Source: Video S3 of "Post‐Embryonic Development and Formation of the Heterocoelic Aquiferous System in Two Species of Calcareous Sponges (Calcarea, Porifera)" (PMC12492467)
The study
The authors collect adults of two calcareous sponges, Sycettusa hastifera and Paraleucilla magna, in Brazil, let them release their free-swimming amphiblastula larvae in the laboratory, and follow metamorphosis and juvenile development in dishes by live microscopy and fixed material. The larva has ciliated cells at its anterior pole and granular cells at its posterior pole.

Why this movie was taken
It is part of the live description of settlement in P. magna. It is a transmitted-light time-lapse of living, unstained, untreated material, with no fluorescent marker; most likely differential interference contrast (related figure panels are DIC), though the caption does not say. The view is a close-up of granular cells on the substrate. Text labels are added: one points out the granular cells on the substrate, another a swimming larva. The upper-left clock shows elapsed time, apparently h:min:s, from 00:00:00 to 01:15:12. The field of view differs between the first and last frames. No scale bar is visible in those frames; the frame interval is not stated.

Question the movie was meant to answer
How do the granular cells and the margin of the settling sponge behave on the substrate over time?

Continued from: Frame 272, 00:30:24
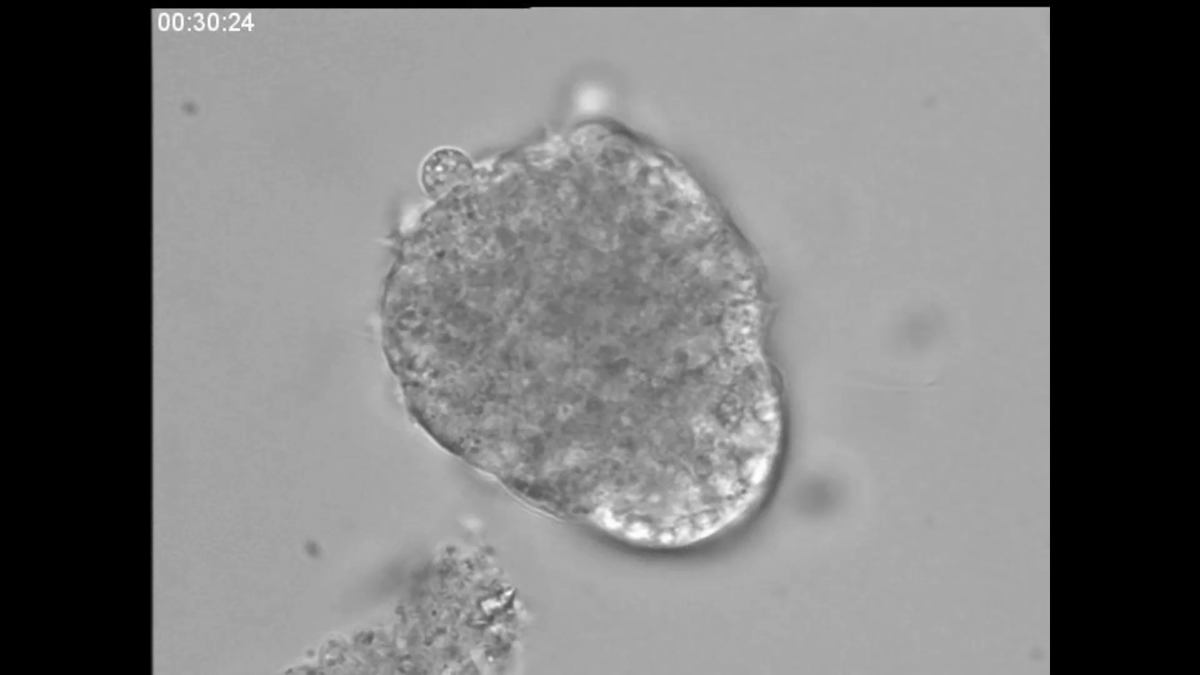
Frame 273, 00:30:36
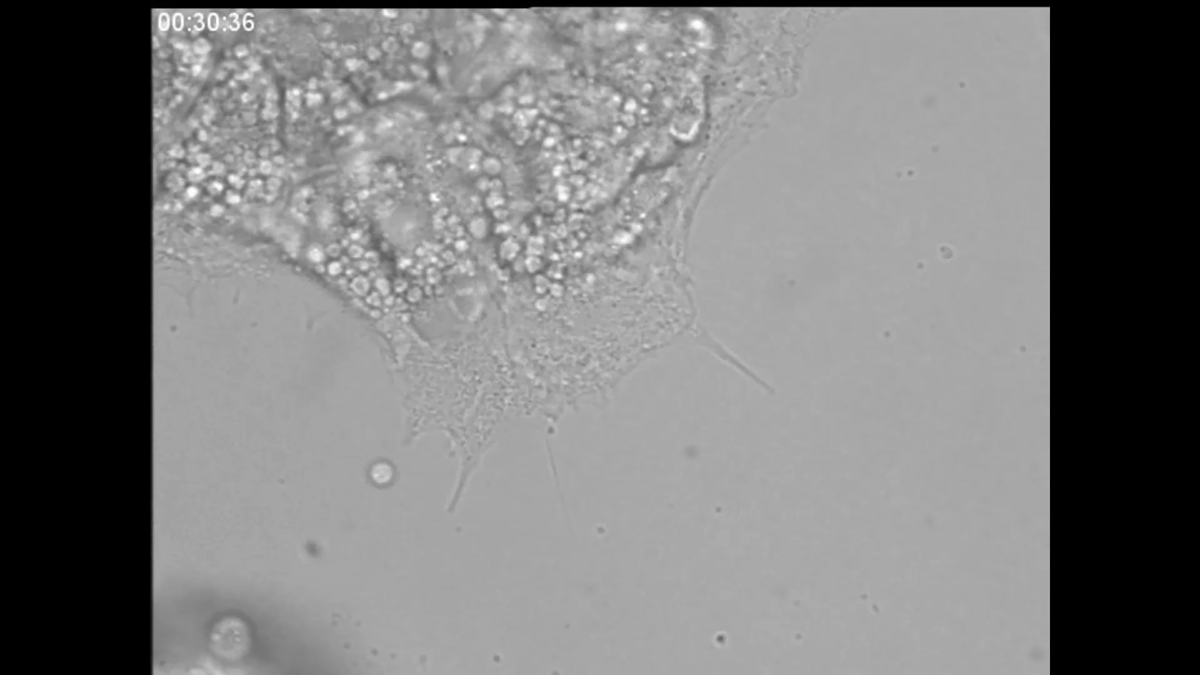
The granular cells are back in view as a flat, gripping margin, apparently the same corner seen at 00:30:12, so this sponge had not rounded up and the compact body was a separate individual. A blurred body bearing a similar round, granule-filled cell lies just off this corner and is probably that individual. The field has changed again, so net advance since the previous frame cannot be judged.

The side process still arises where the lamella meets the concave edge, and another tapers from the tip. If these are the earlier processes, they have outlasted the 24 seconds, which suits stable, probably adherent extensions held in tension. A third, much finer thread runs outward beside a small bead, possibly debris, at the fringe. It could be a filopodium or a retraction fibre left as the edge withdrew.

Refractile inclusions, probably yolk or lipid, stay crowded in the thicker cell bodies, while the lamella is finely textured cytoplasm. They now look like separate bright spheres rather than a dark-centred mosaic, probably through focus. A clear oval where the granules end may be a nucleus or vacuole.

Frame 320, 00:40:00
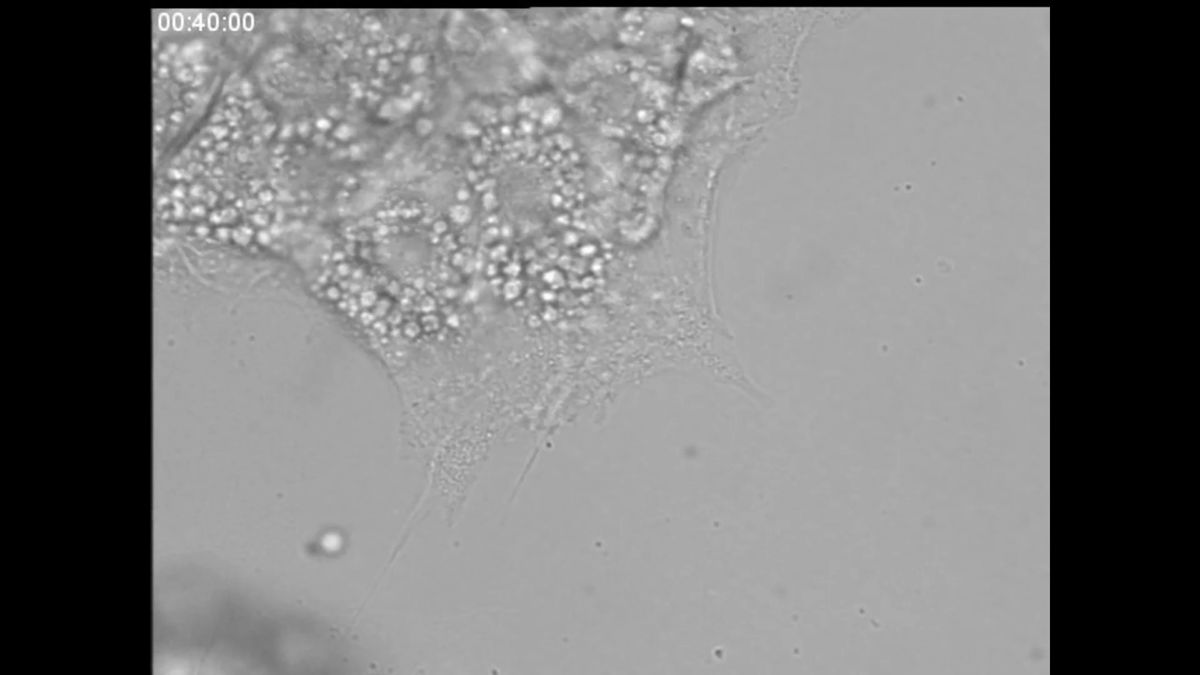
The granular cells spread at this corner by filling in around the anchored side process. Relative to substrate particles, its tip stays nearly fixed while its base broadens and the concave edge above advances steadily, by about a quarter of a cell body's width, into a smooth arc. Attached processes thus probably guide lamella, with tension smoothing the edge between them. The front between the side process and the tip gains almost nothing.

At the tip, a refractile ridge builds from about 35:36. Then, within one 12-second step ending at 38:36, a straight process about a cell body long appears beyond it, and a shorter one appears beside the fringe bead in the same half minute. Substrate particles keep their sharpness across that step, so a focus change does not explain it. This looks too fast for ordinary filopodial growth; the processes may already have stood off the substrate and been laid down, with the ridge as their raised base.

Behind, the inclusions also move outward, though by less than the arc, and settle into two rings around clear centres, one persisting from about 32:12, favouring nuclei in individual cells. The clear oval noted earlier is gone, so it was probably a transient bulge or vacuole. The fringe bead keeps station with substrate particles, so it is probably debris.

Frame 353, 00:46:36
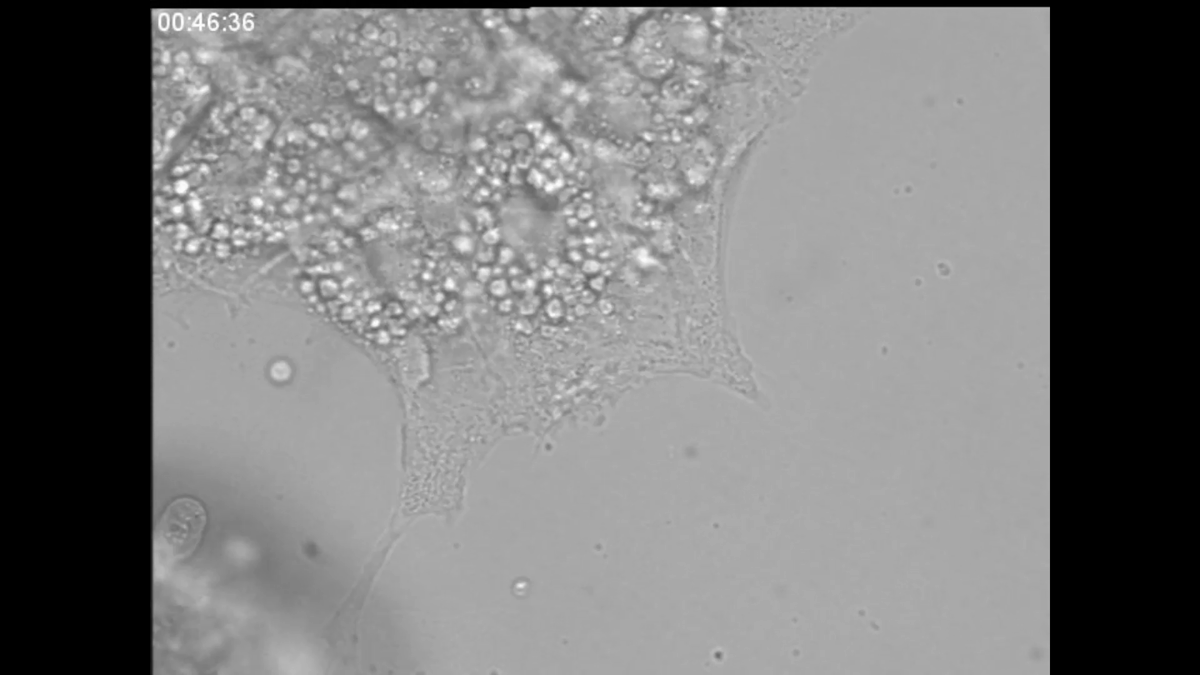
The granular cells fill out the tip rather than lengthen it. Cytoplasm advances along the base of the long anchored thread while the neighbouring front stays almost fixed relative to substrate particles, making a tapered tip blunt and broad. Most of this occurs by 42:12; the thread later thickens, and by about 44:48 its far end splays near the blurred neighbour. That supports the idea that attached processes guide spreading. The side process broadens at its base, and the concave edge above it keeps advancing, at a little over half its earlier pace.

The straight process beside the debris bead instead withdraws, shortening from about 42:00 until it is almost gone at 46:36, while a refractile ridge forms in line with it inside the lamella. In fibroblasts, filopodia that fail to grip are often recycled into the lamella (PMC4167701), and the same may be happening here.

A few inclusions enter the tip's base around 41:00, then fall back, so the cell body pauses after its earlier advance. A clear, blunt lobe replaces them from about 43:24 and persists, perhaps a cytoplasmic bulge or an overlapping cell edge. A blurred body nearby encroaches, and an oval, granule-bearing cell becomes visible beside it; contact with this margin is not visible.

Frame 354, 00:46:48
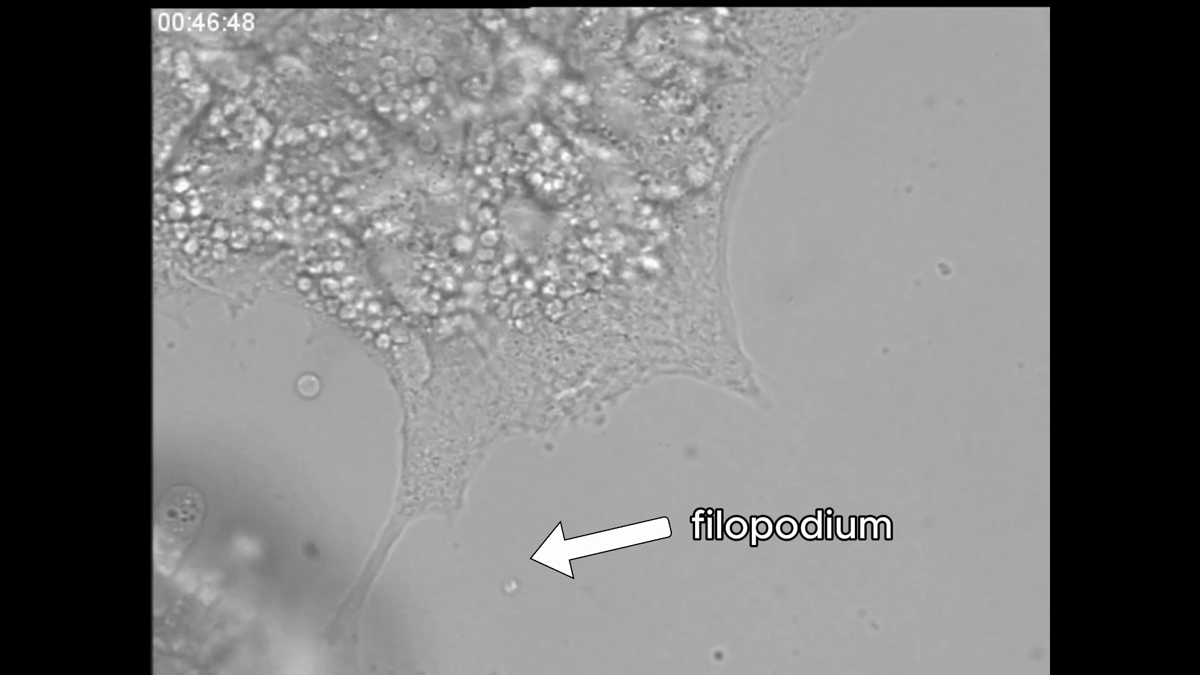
The granular cells hold their margin over these 12 seconds. The long thread beyond the tip, the side process and the concave edge between them keep their positions relative to substrate particles, while two small rounded bodies beside the margin shift, probably carried by water movement. The thread does not bend with them, which fits an attached process under tension. Its far end splays where it crosses the blurred edge of the neighbouring body, perhaps giving it more than one grip on the substrate.

The authors' label now identifies the thread as a filopodium, favouring an active protrusion over a retraction fibre. In other animal cells, filopodia are slender extensions built on bundled actin that probe and grip the substrate. This one is broader and tapered where it joins the lamella, consistent with the earlier inference that cytoplasm enters it and lamella fills in behind, but its actin is not visible.

The inclusions blur and the lamella's fine texture changes together, so a focus shift, rather than cell rearrangement, probably explains these interior differences.

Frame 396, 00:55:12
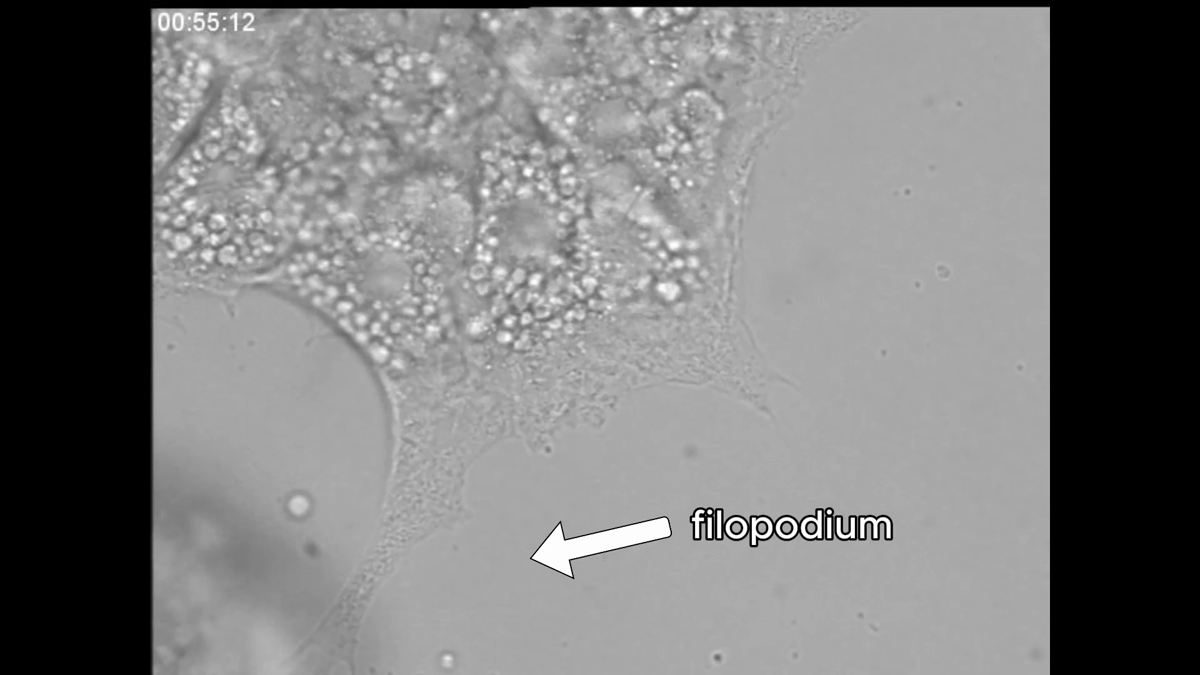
The granular cells are converting the labelled filopodium into a broad, cytoplasm-filled extension. Finely textured cytoplasm progressively occupies the thread, most clearly after about 51:00, while the ragged corner at its base barely moves relative to substrate particles. This strengthens the idea that an attached process guides lamellar spreading. Beyond the filled part, the splayed end persists as separate fine branches by 52:00; contact with the blurred neighbour is not visible.

The adjoining concave edge becomes a smoother, more sharply bounded arc, probably under tension. Across the lobe, the side process and the concave margin above it keep advancing at the pace of the previous interval, and fine projections appear at the process's tip. The refractile ridge left where the other process withdrew moves inward from about 47:00 and fades after about 51:00, as if carried rearward by flow of the lamella's cytoskeleton.

Behind the lamella, inclusions form a persistent ring around a clear centre from about 48:12, with a second centre in the neighbouring cell; both are probably nuclei. A straight boundary between these cells sharpens, although focus contributes. Their granules shift outward only slightly. The clear blunt lobe fades after about 52:24, favouring a temporary bulge or overlap.

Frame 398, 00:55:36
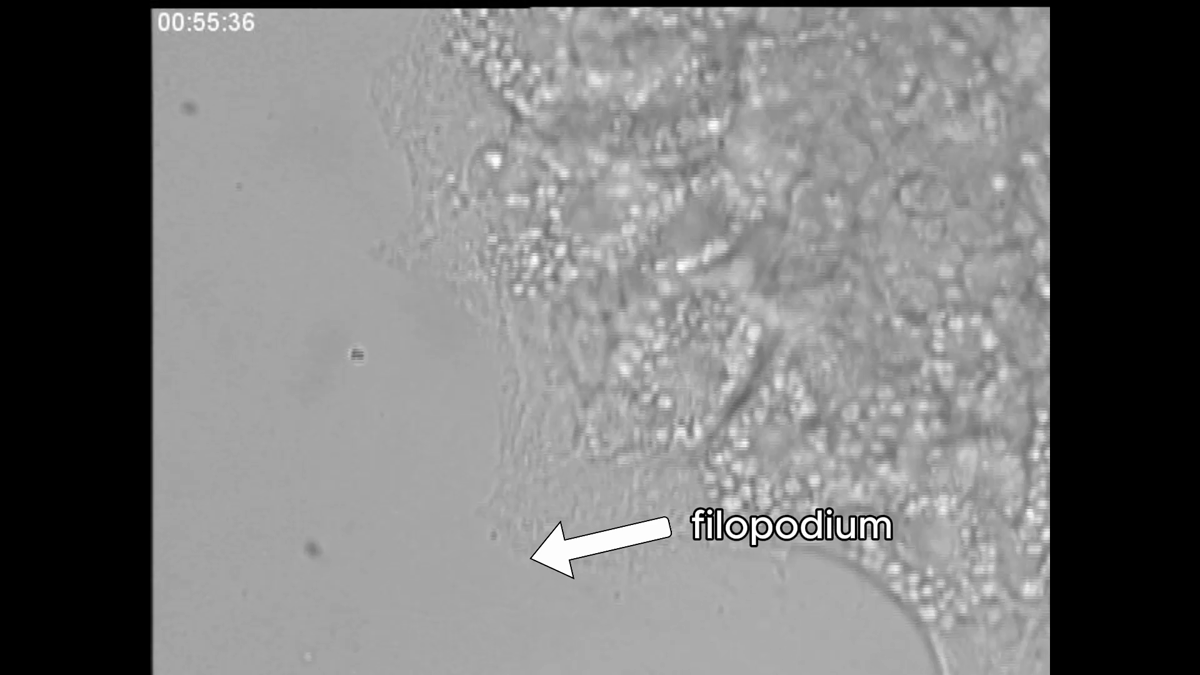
The granular cells' long extension is anchored by a spray of branches: the field shifts at 55:24 and brings the whole fork into view, with the cytoplasm-filled shaft dividing into three fine, nearly straight processes. The splay was already present minutes earlier, so the move reveals the fork rather than recording its formation. Branching probably gives the extension several sites for probing and gripping the substrate. Some branches overlap the blurred edge of the neighbouring body, which lies largely out of focus, so contact remains unproven.

The view then moves along the rim to the stretch passed at 00:30:00. Relative to the same substrate particle, the edge has gained only a little in 25 minutes: the lobe's corner is in the same place, the bay beside it is slightly shallower, and the filopodium on its far side has become a pointed lamella whose tip lies where the cone of the process ended. That first site thus also filled in along its process, while its outer thread is no longer visible. In the cell beside the furrow, inclusions surround a clearer, probably nuclear centre. A sharply outlined oval deeper inside could be a nucleus or a separate cell.

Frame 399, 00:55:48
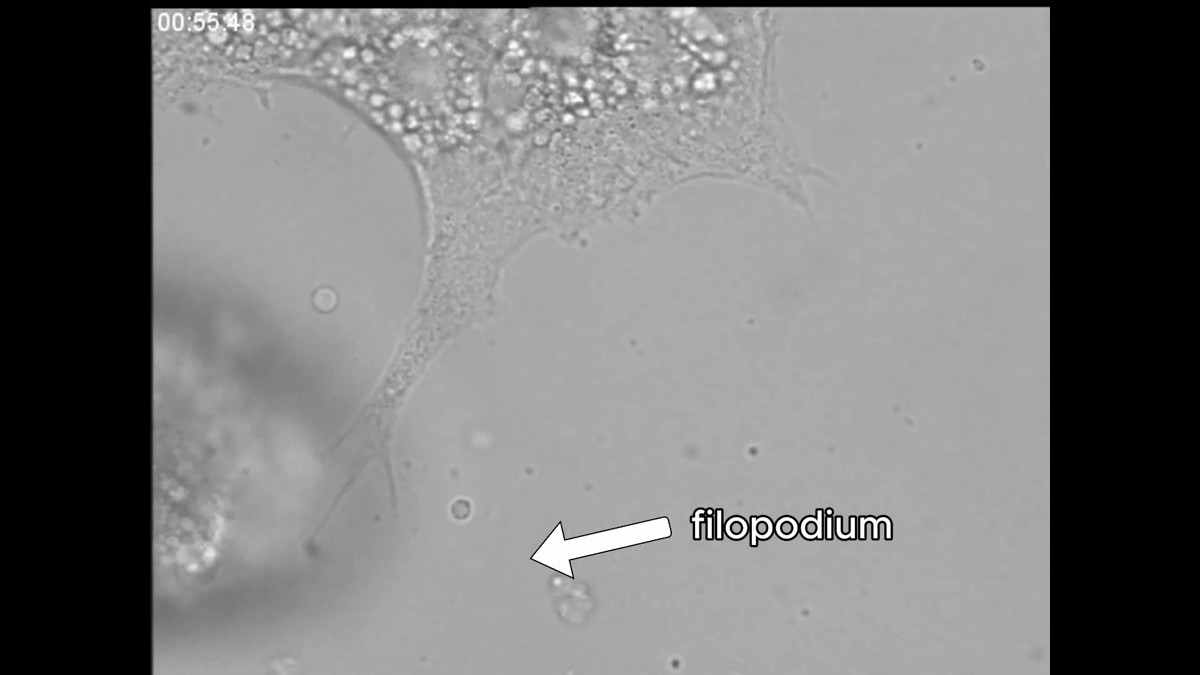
The granular cells' long extension is back in view, still anchored and forked, as the field returns from farther along the rim; no advance can be measured across this move. Finely textured cytoplasm fills the shaft almost to the fork, then gives way to three clear, nearly straight branches. The fine particles thus stop where the process narrows, probably because the branches are too thin to admit them and are supported mainly by actin bundles. Their splayed, straight form fits several grip points sharing tension, though neither actin nor adhesion is visible.

The longest branch fades out beside or beneath the neighbour's blurred edge. The dark spot at its apparent end is dirt in the optics, since it keeps the same place in the image whatever the field, so contact is still unproven. At the lamella's opposite corner, the side process also ends in fine points beyond a concave edge. Large inclusions remain in the cell bodies, so both extensions are still led by thin cytoplasm.

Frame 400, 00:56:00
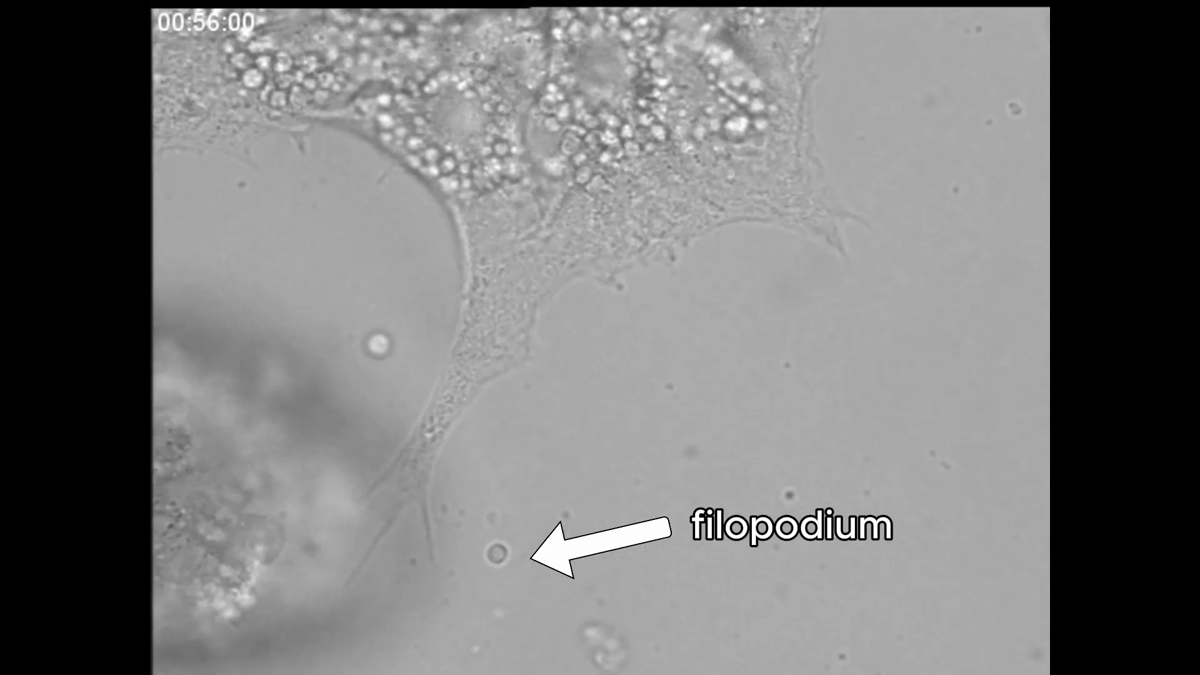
The granular cells hold their margin over these 12 seconds. The field has moved again, but the forked extension, the side process and the concave edges all keep their places relative to substrate particles. The three branches keep their lengths and splay, while a small round body in the bay drifts separately. Their stability fits processes gripping the substrate, though adhesion itself is not visible. The longest branch can now be followed a little past the dirt spot before it fades out beneath or beside the neighbour.

A focus change sharpens the inclusions, the boundary between two granular cells and a clear oval beside it, perhaps a nucleus or vacuole. That boundary now traces into the lamella, suggesting that more than one cell contributes to this spreading front. The neighbouring body, also sharper, shows a smooth, rounded bulge on its surface, possibly a cell or bleb, but no secure contact with this margin.

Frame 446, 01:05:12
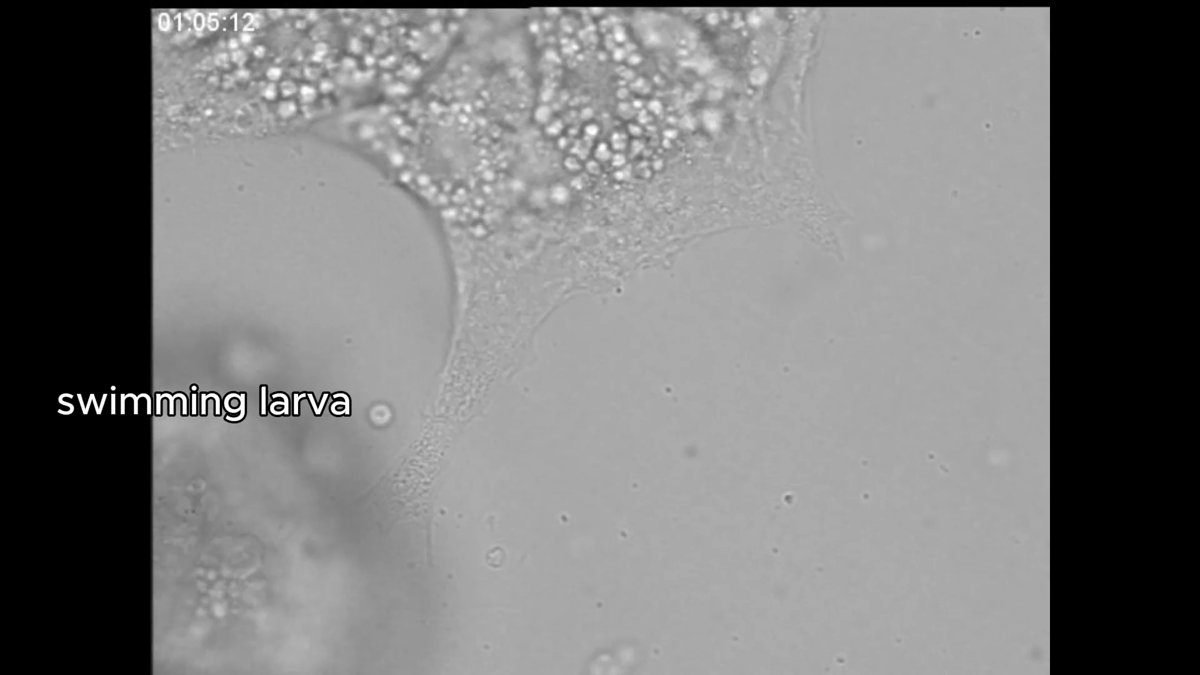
The granular cells keep turning the forked filopodium into lamella, and a cell body now follows. Finely textured cytoplasm moves down the shaft and fills the base of the fork, making it a broad foot while one branch stays anchored at nearly the same tip. The longest branch shortens and fades by about 01:03:30, so it probably withdrew, was absorbed into the foot or left focus. The bays on either side gain little relative to substrate particles, so spreading remains concentrated along the anchored process.

Beside the smooth arc, refractile inclusions move outward into the extension's base from the first few minutes, by more than a quarter of the cell body's width in all, so this cell is moving in behind the lamella it built earlier. The neighbouring cell's inclusions instead gather into a denser cluster, possibly through cytoskeletal contraction, although focus contributes.

The label identifies the neighbouring body as a swimming larva. It stays close by while its surface detail changes, so it may be turning in place, but neither beating cilia nor contact with the extension is visible.

